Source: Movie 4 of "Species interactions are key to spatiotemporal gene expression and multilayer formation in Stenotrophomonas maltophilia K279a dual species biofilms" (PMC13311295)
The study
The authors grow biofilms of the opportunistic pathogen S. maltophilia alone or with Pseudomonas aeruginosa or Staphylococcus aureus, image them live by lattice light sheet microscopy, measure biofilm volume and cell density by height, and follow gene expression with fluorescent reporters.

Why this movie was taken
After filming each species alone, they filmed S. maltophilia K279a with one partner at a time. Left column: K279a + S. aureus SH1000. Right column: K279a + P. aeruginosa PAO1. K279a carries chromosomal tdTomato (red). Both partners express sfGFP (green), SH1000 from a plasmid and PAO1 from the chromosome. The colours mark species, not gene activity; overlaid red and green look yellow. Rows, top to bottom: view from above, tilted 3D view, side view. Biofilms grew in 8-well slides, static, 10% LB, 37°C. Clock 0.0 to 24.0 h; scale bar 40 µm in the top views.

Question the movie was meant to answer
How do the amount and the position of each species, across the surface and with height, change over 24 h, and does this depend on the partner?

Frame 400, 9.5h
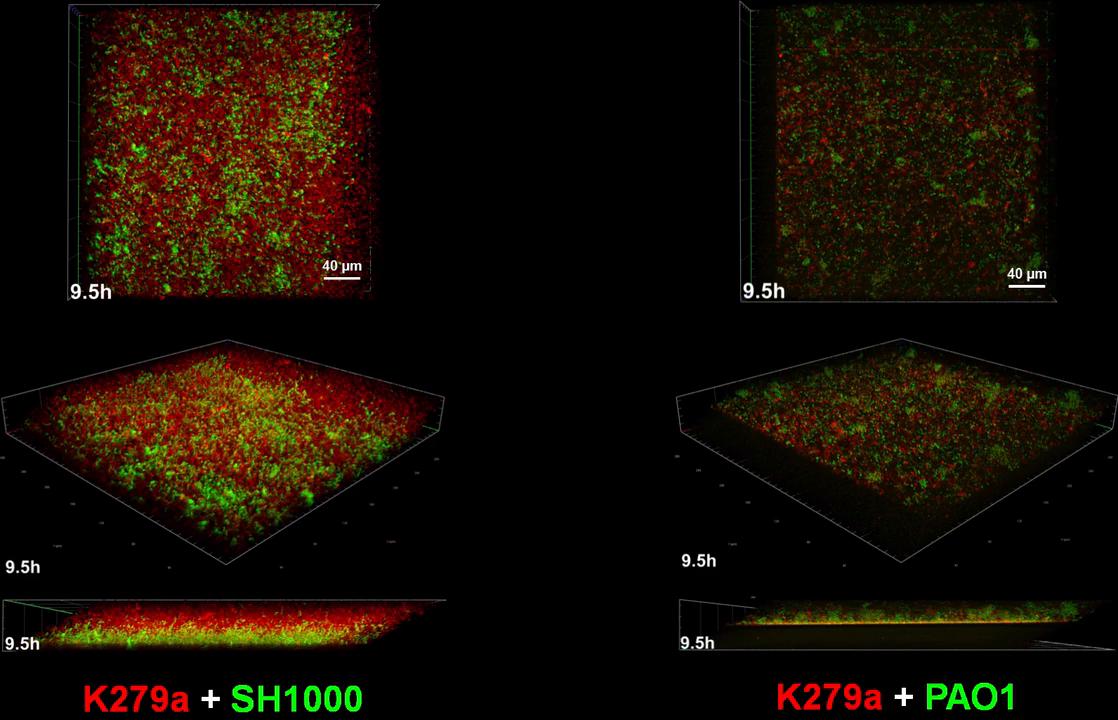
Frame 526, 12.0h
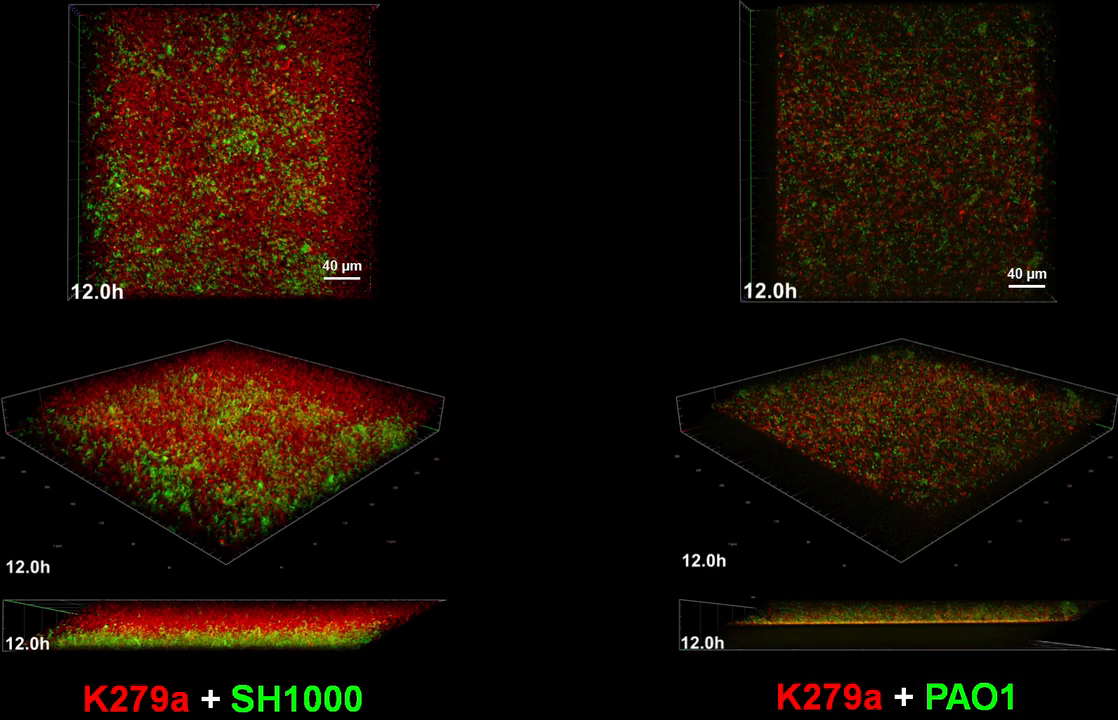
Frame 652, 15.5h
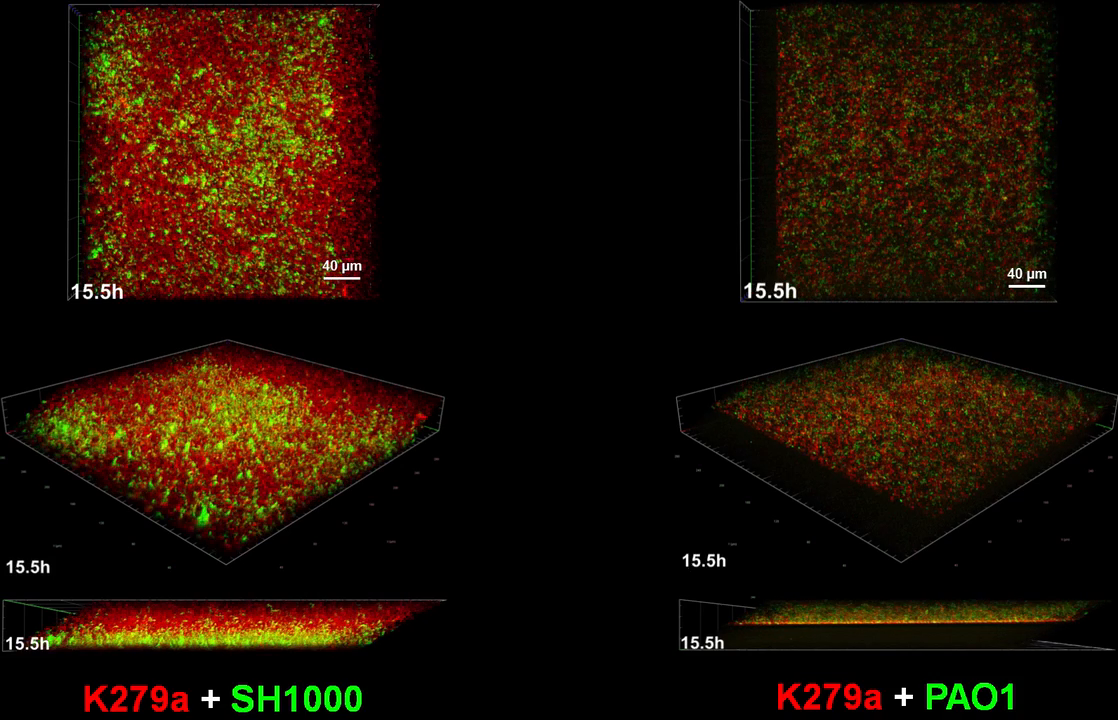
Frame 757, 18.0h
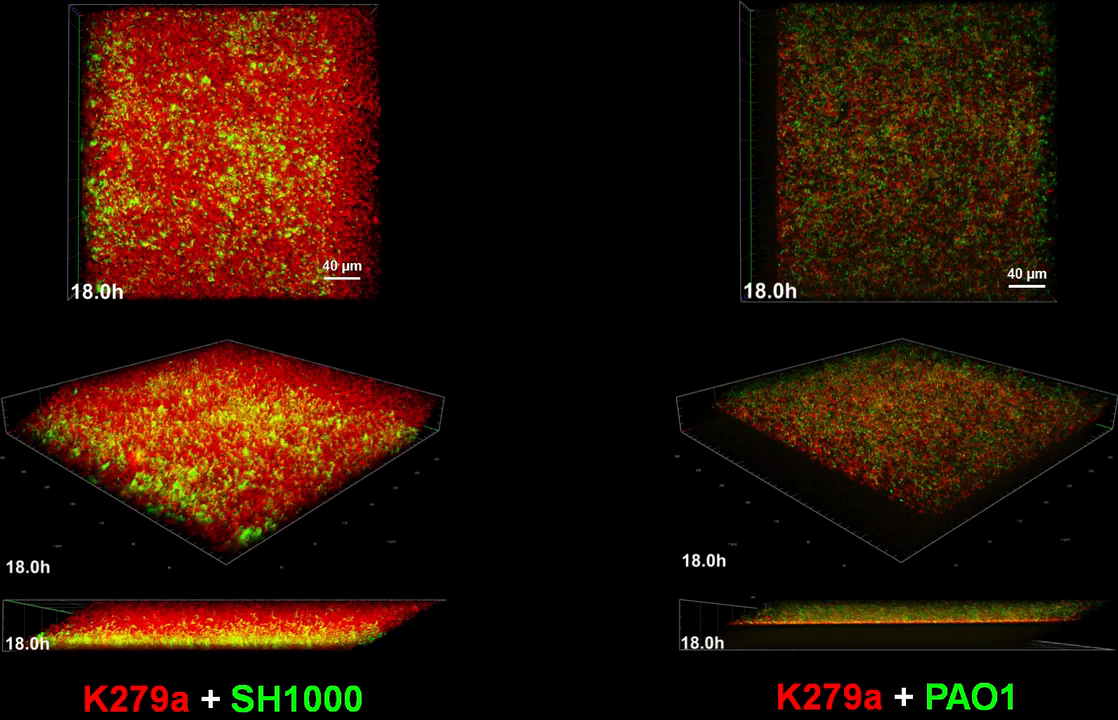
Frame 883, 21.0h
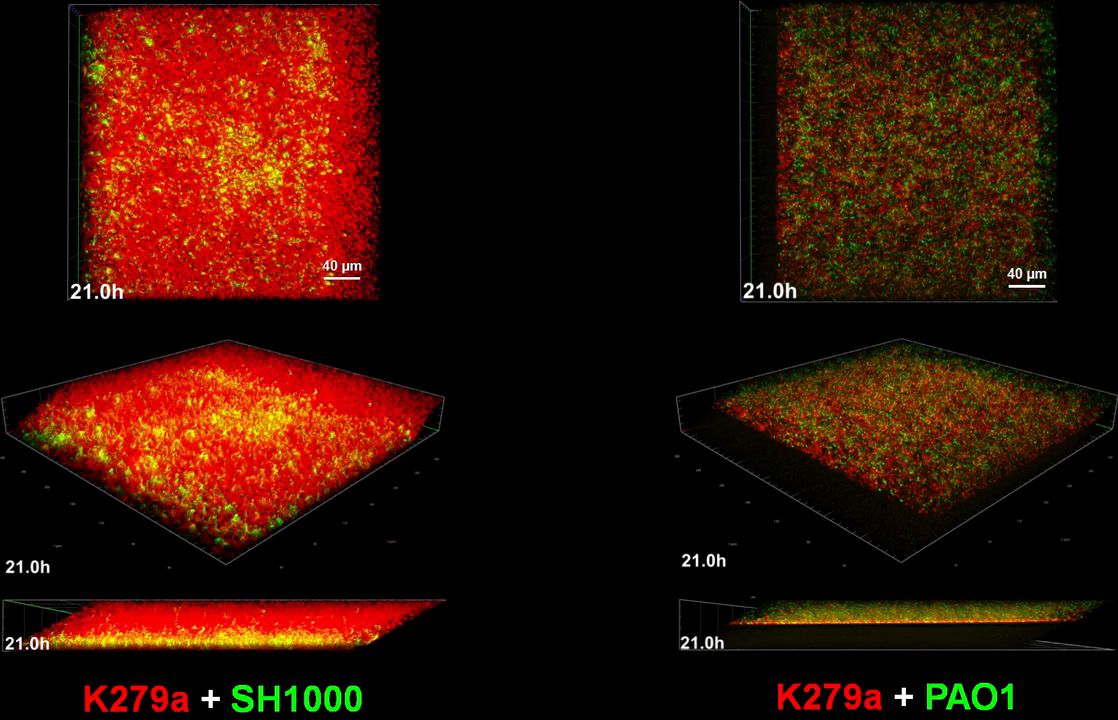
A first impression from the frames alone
PAO1's presence is linked to loss of K279a's upper population, while K279a at the glass recovers. Frames: beside PAO1, K279a strengthens at the glass from about 7.5 h to 24 h and keeps much of its pattern, but never builds the upper band seen beside SH1000. The notes say K279a alone also builds a thick layer. Earlier work found much less K279a with PAO1 (PMC10714729, cited in the notes). Inference: competition may act by height, affecting loose or swimming K279a (through oxygen use or secreted compounds in the liquid) while attached cells are sheltered. This differs from general inhibition. Unequal inocula and different imaged heights are confounders.

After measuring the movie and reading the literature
K279a beside PAO1: basal, but not lost above
In one film, S. maltophilia beside P. aeruginosa stays brightest at the glass and never forms the upper band seen with S. aureus, as the paper already reports, yet its signal higher up grows rather than being lost, and whether the partner causes the shortfall cannot be told.

What could not be tested comes first. There is one film per condition, no film with matched inoculum or depth, and nothing that separates loose from attached cells or measures oxygen or secreted compounds. The cause is therefore untested.

The first reader's picture is largely right. Beside P. aeruginosa PAO1, K279a is brightest at the glass at 49 of 49 time points, while beside S. aureus its peak is raised at 34 of 34 time points from 7.5 h. Signal at the glass falls to 87 at 5 h and reaches 204 by 24 h. The basal pattern persists between frames late in the film, whereas PAO1's does not.

The word 'loss' is wrong. After 5 h K279a above the glass rises in 30 of 38 steps at each of four heights, about fivefold at 8-12 µm against 2.3-fold at the glass. Bleed-through accounts for a minor part at most.

One control goes against me. Compared with K279a filmed alone, the upper signal relative to the glass is lower beside PAO1 in at least 24 of 27 time points after 10.5 h. Before that it is equal or higher at 8-12 µm in 12-19 of 19 time points, and undecided higher up because the answer changes with background. That late shortfall is what a height-specific effect predicts. But the single-species rendering saturates and jumps at 10.5-11.5 h, and the paper's volume and density plots for K279a alone show no such jump. By those plots K279a reaches roughly 12 thousand µm3 alone, 17-18 thousand with PAO1 and 125 thousand with S. aureus (read by eye), making S. aureus the outlier. The stacks also differ: about 24 µm is imaged above the glass with PAO1, about 44 µm with S. aureus.

The finding is the authors' own. They state strong basal colonisation with exclusion from upper regions and plot it in Fig. 8. Their 2023 paper already put K279a at the bottom and PAO1 on top, and reported more than 80% less S. maltophilia volume with P. aeruginosa, which conflicts with the present volumes. Fig. 7C, with much K279a and little PAO1 at 35-50 µm, conflicts with Fig. 8.

What is left is a possible late, height-specific limit on K279a, which I put at 0.2. Counting K279a by height in raw stacks, alone and with PAO1, at equal inoculum and depth, would settle it. The report scores low: already published, overstated as a loss, cause untested.

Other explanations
A. PAO1 limits upper K279a specifically, sparing attached cells (first reader). For: after 10.5 h upper/glass red is below K279a alone in at least 24 of 27 time points at both heights, while glass red recovers; K279a alone steps up at 10.5-11.5 h and the PAO1 film does not. Against: upper red with PAO1 still grows faster in proportion than glass red at 8-12 µm; Figs 1C/D and 7B/C show no deficit against K279a alone; the single-species glass signal is saturated or occluded, which distorts the ratio. Loose versus attached, oxygen and secreted compounds are untested; in another strain pair inhibition was contact-dependent, not by supernatant (PMC4584994). About 0.25 for the height-specific shortfall; the named mechanism is lower.
B. Depth, display and drift explain everything. For: 24 versus 44 µm, saturation, glass drift of 7 px, an abrupt mmc8 step not seen in Fig. 1C. Against: at matched height the peak is at the glass in 49 of 49 with PAO1 and raised in 34 of 34 with SH1000. About 0.15 as the whole explanation, a likely contributor.
C. General suppression after a denser start with PAO1. For: initial coverage differs; PMC10714729 reports lower volume. Against: Fig. 7B volume is not lower than alone. About 0.08.
D. Bleed-through makes the upper red. For: red and green still correlate after removing height trends (0.68 at 3 h, 0.27 at 24 h). Against: detrended slopes are 0.04-0.35, so at most about 23 of the 86 units at 8-12 µm at 24 h. About 0.02.

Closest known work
Nearest: PMC13311295 (source, opened): same film, same conclusion of basal K279a excluded from the top beside PAO1. Left as new: only that upper K279a signal rises in absolute terms, and that figures 7C and 8 disagree.
PMC10714729 (opened): same species and medium, endpoint CLSM at 24-72 h; K279a at the bottom, PAO1 on top; ratio 24/76 at 24 h and 7/93 at 72 h; S. maltophilia volume down more than 80% with P. aeruginosa at 24 h; sandwich with S. aureus. Differs: no time-lapse, and its reduction conflicts with Fig. 7B here.
PMC4584994 (opened): clinical strains RR7/RR8; P. aeruginosa inhibits S. maltophilia in planktonic and biofilm culture by contact, not supernatant; no height profile in the passages read.
PMC5233685 (opened, a check, only an unrelated passage returned; abstract): S. maltophilia growth disturbed during dual biofilm formation.
PMC9927254 (abstract only): P. aeruginosa promotes S. maltophilia adherence to epithelium.

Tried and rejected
First side-view crops missed the panel, redone in checks. Absolute red was not compared between panels, because display scaling is unknown; ratios and changes within a panel were used. My earlier statement that K279a with PAO1 is no less elevated than alone until 10 h was too strong: it holds at 8-12 µm in 12-19 of 19 time points, but at 13-18 µm it reverses with a background of 20 (3-7 of 19). The ninefold rise at 13-18 µm was dropped as a claim because it depends on background. Bleed-through was re-tested without height trends, replacing the first, confounded test. Movies 5 and 6 rejected as abundance controls. The paper was first opened in a check, so the image reading was not fully blind.

